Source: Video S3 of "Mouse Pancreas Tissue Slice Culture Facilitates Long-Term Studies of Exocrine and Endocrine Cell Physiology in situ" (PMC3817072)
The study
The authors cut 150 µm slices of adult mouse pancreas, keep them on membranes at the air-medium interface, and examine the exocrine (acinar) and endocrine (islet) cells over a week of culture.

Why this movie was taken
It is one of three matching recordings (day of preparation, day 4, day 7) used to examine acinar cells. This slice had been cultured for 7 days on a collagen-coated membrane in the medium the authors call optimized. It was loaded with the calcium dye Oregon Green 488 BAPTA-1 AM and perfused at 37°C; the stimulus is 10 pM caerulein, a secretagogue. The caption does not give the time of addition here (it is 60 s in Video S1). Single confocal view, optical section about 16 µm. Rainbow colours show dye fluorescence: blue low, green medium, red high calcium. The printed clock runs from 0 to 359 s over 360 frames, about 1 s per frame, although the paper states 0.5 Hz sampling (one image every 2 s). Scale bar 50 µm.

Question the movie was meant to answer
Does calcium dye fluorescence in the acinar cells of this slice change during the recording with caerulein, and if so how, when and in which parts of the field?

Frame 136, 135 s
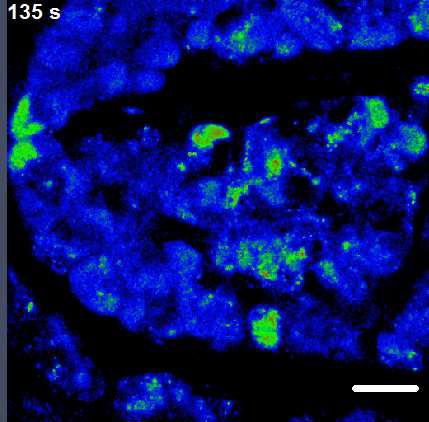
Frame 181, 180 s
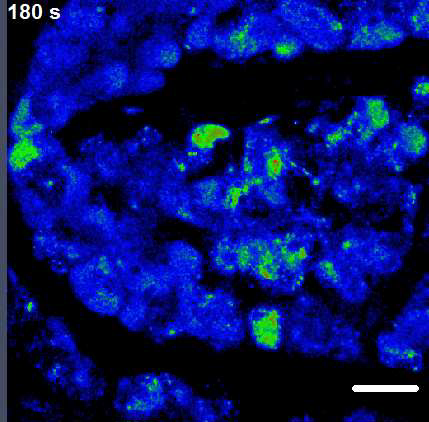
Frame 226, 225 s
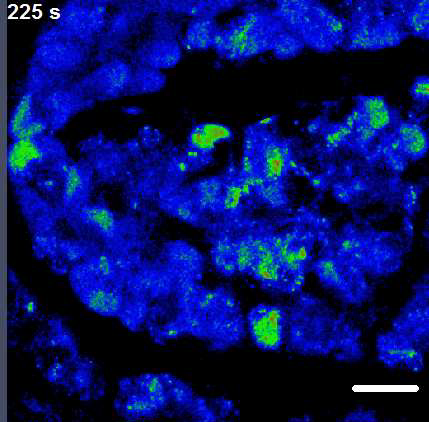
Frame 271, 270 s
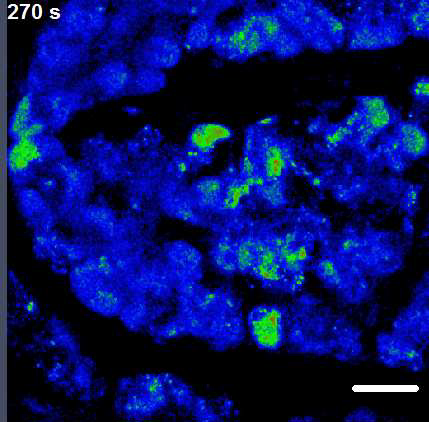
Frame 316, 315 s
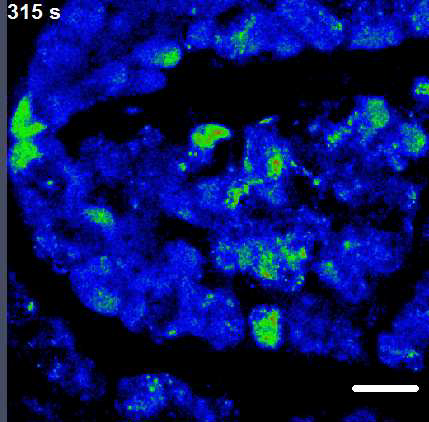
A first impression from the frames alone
A two-step sequence seems to recur: lobule-edge profiles fire, then about 13 s later a distant cleft-edge cell fires. Seen: the joined profiles rise at about 128-132 s and 313-315 s. The cleft-edge cell has its two strong transients at about 142 s and 326 s. Both sites therefore repeat at about 183 s, with the same order and a similar lag. They lie roughly 100 µm apart by the scale bar. At 143 s a small spot in the tissue between them and a cell beside the cleft-edge cell are also mildly raised; this is not clear at 328 s. Inference: a slow relay through weakly responding cells, a diffusible signal such as ATP from non-acinar cells, or two independent oscillators of similar period. The notes treated these sites separately and explained the cleft-edge cell only through the bulge. With two repeats, coincidence is quite possible.

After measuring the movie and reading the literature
Repeated 12-second calcium sequence fits chance
In one week-old pancreas slice, two spots about 100 µm apart each flashed with calcium twice, in the same order 8-12 s apart, but most of the tissue between them stayed quiet and unrelated flashing cells would give about as many such pairs by chance.

At low caerulein doses pancreatic acinar cells fire slow, repeated calcium transients. The first reader saw two places in this day-7 slice, the pointed profiles at a lobule's edge and a blunt cell facing the cleft, fire twice in the same order, and asked whether one drives the other.

What cannot be settled comes first. Blockers, ablation and longer recording are unavailable, and the sequence is 2 of 2 events in one movie. My chance test would notice a single genuine follower pair only 12% of the time. A causal link is untested, not disproved.

The events are real. Edge profiles rise at 127-132 and 313 s, the cleft cell at 139 and 326 s, far above noise, without a splice and with drift under 1.4 px. The lag is 12.3 and 12.2 s from one edge profile, 7.8 and 12.3 s from its partner, across about 100 µm.

Transmission finds little support. No front crosses the gap in either sequence. The small spot between the sites fires after the cleft cell and is quiet the second time; the neighbouring cell leads by a second once and is quiet the second time. The edge is not the sole antecedent: at 313 s the bulge beside the cleft cell and two lobule cells fire within half a second of it. That burst is itself striking unmerged (P below 0.001 in 0.6 s), but P=0.016 after joined profiles are merged and 0.33 in a 2 s window.

Chance produces such pairs readily. Shuffling gives 2.3 equally complete distant pairs; the movie has 2. A lag repeated to half a second occurs 1.2 times by chance and once here; alone, the pair reaches P=0.07-0.08.

Against my reading, distant pairs at 8-16 s lag are in excess in all three movies. Corrected for eight windows this is P=0.09 here and 0.10 in Video S1; here it disappears when the cleft cell is left out. Video S2 is contaminated by motion. The near-neighbour control works only under 15 µm, where regions may belong to one cell.

The parts of the source paper read describe oscillations and plot single traces, with no timing between sites. A later slice study found coordination within acini, not between them, including at 10 pM cerulein. I infer coincidence between slow oscillators, about 78% likely, for this one pair only.

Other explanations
Rivals are not exclusive; each is given as the chance that it is the main explanation.

1. Slow relay through weakly responding cells, about 3%. For: a spot and a neighbour rise near 140 s. Against: 0 of 2 sequences show a front; the spot nearest the source fires after the cleft cell; neither fires in the second sequence. Cells out of the optical section are unseen.

2. Diffusible signal from the edge cells (e.g. ATP), about 5%. For: same order twice, 8-12 s over about 100 µm. Against: no distance-ordered responses between the sites. Cell identity is unmarked, and no blocker was used, so untested.

3. Local trigger by neighbour or bulge, about 7%. For: neighbour 1.1 s before in event 1, bulge 12.7 s before in event 2. Against: 2 of 3 bulge events (87, 181 s) and all other neighbour events (40, 91, 197, 276 s) have no full cleft transient after them. The cleft cell's slow foot at 320-324 s may be stray light from the bulge (inference).

4. Shared trigger across the field at 313 s, about 6%. For: five profiles within 0.6 s, P below 0.001 unmerged and 0.005 at 1 s; four sites after merging the joined profiles, P=0.016. Against: merged P=0.06 at 1 s and 0.33 at 2 s, window chosen post hoc; no equivalent at 127-131 s.

5. Drift, focus or splice artefact, about 1%: smooth drift, no jump.

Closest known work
Nearest opened: PMC9165796 (passages). Acute mouse pancreas slices, acinar Ca2+ imaging with ACh and cerulein including 10 pM. Same: slice, stimulus, slow oscillations. It reports synchrony and temporal delays within an acinus, different patterns between acini, functional links only within acini, and discusses gap-junction waves and possible ATP release. Differs: fresh slices; the passages read describe no lagged pair 100 µm apart. What would be left as new, a distant lagged link in a day-7 slice, is not established here.

PMC10952723 (opened): perspective on in vivo acinar Ca2+ imaging; baseline spiking with CCK; no lagged sites.

PMC6180170 (passages): liver lobule-scale Ca2+ waves through neighbours; a true relay for comparison.

PMC8788766 and PMC6046068 (search abstract only, a check, not opened): immune, stellate, nerve and acinar Ca2+ signals in pancreatic lobules.

Yule 1996 and Stauffer 1993: seen only as citations in PMC9165796, not opened.

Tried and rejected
Front along the joining line: none in 2 sequences. Repeated-lag pairs in main at 0.5, 1, 2, 5 s tolerance: P=0.74, 0.11, 0.58, 0.80. S1 distant followed pairs first gave P=0.0 (32 against 19); set aside because the null spread events into the silent first minute; from 130 s onward P=0.125. S2 clusters of up to 18 events near 33 and 252 s lie beside frame-difference spikes, so treated as motion/focus. Lag-window scan and removal of the cleft cell or the 313 s events. My earlier near-neighbour control under 30 µm was downgraded: it holds only under 15 µm. Splice and drift rejected. Impossible onsets (negative or out of range) and small ones from the detector were filtered before testing.

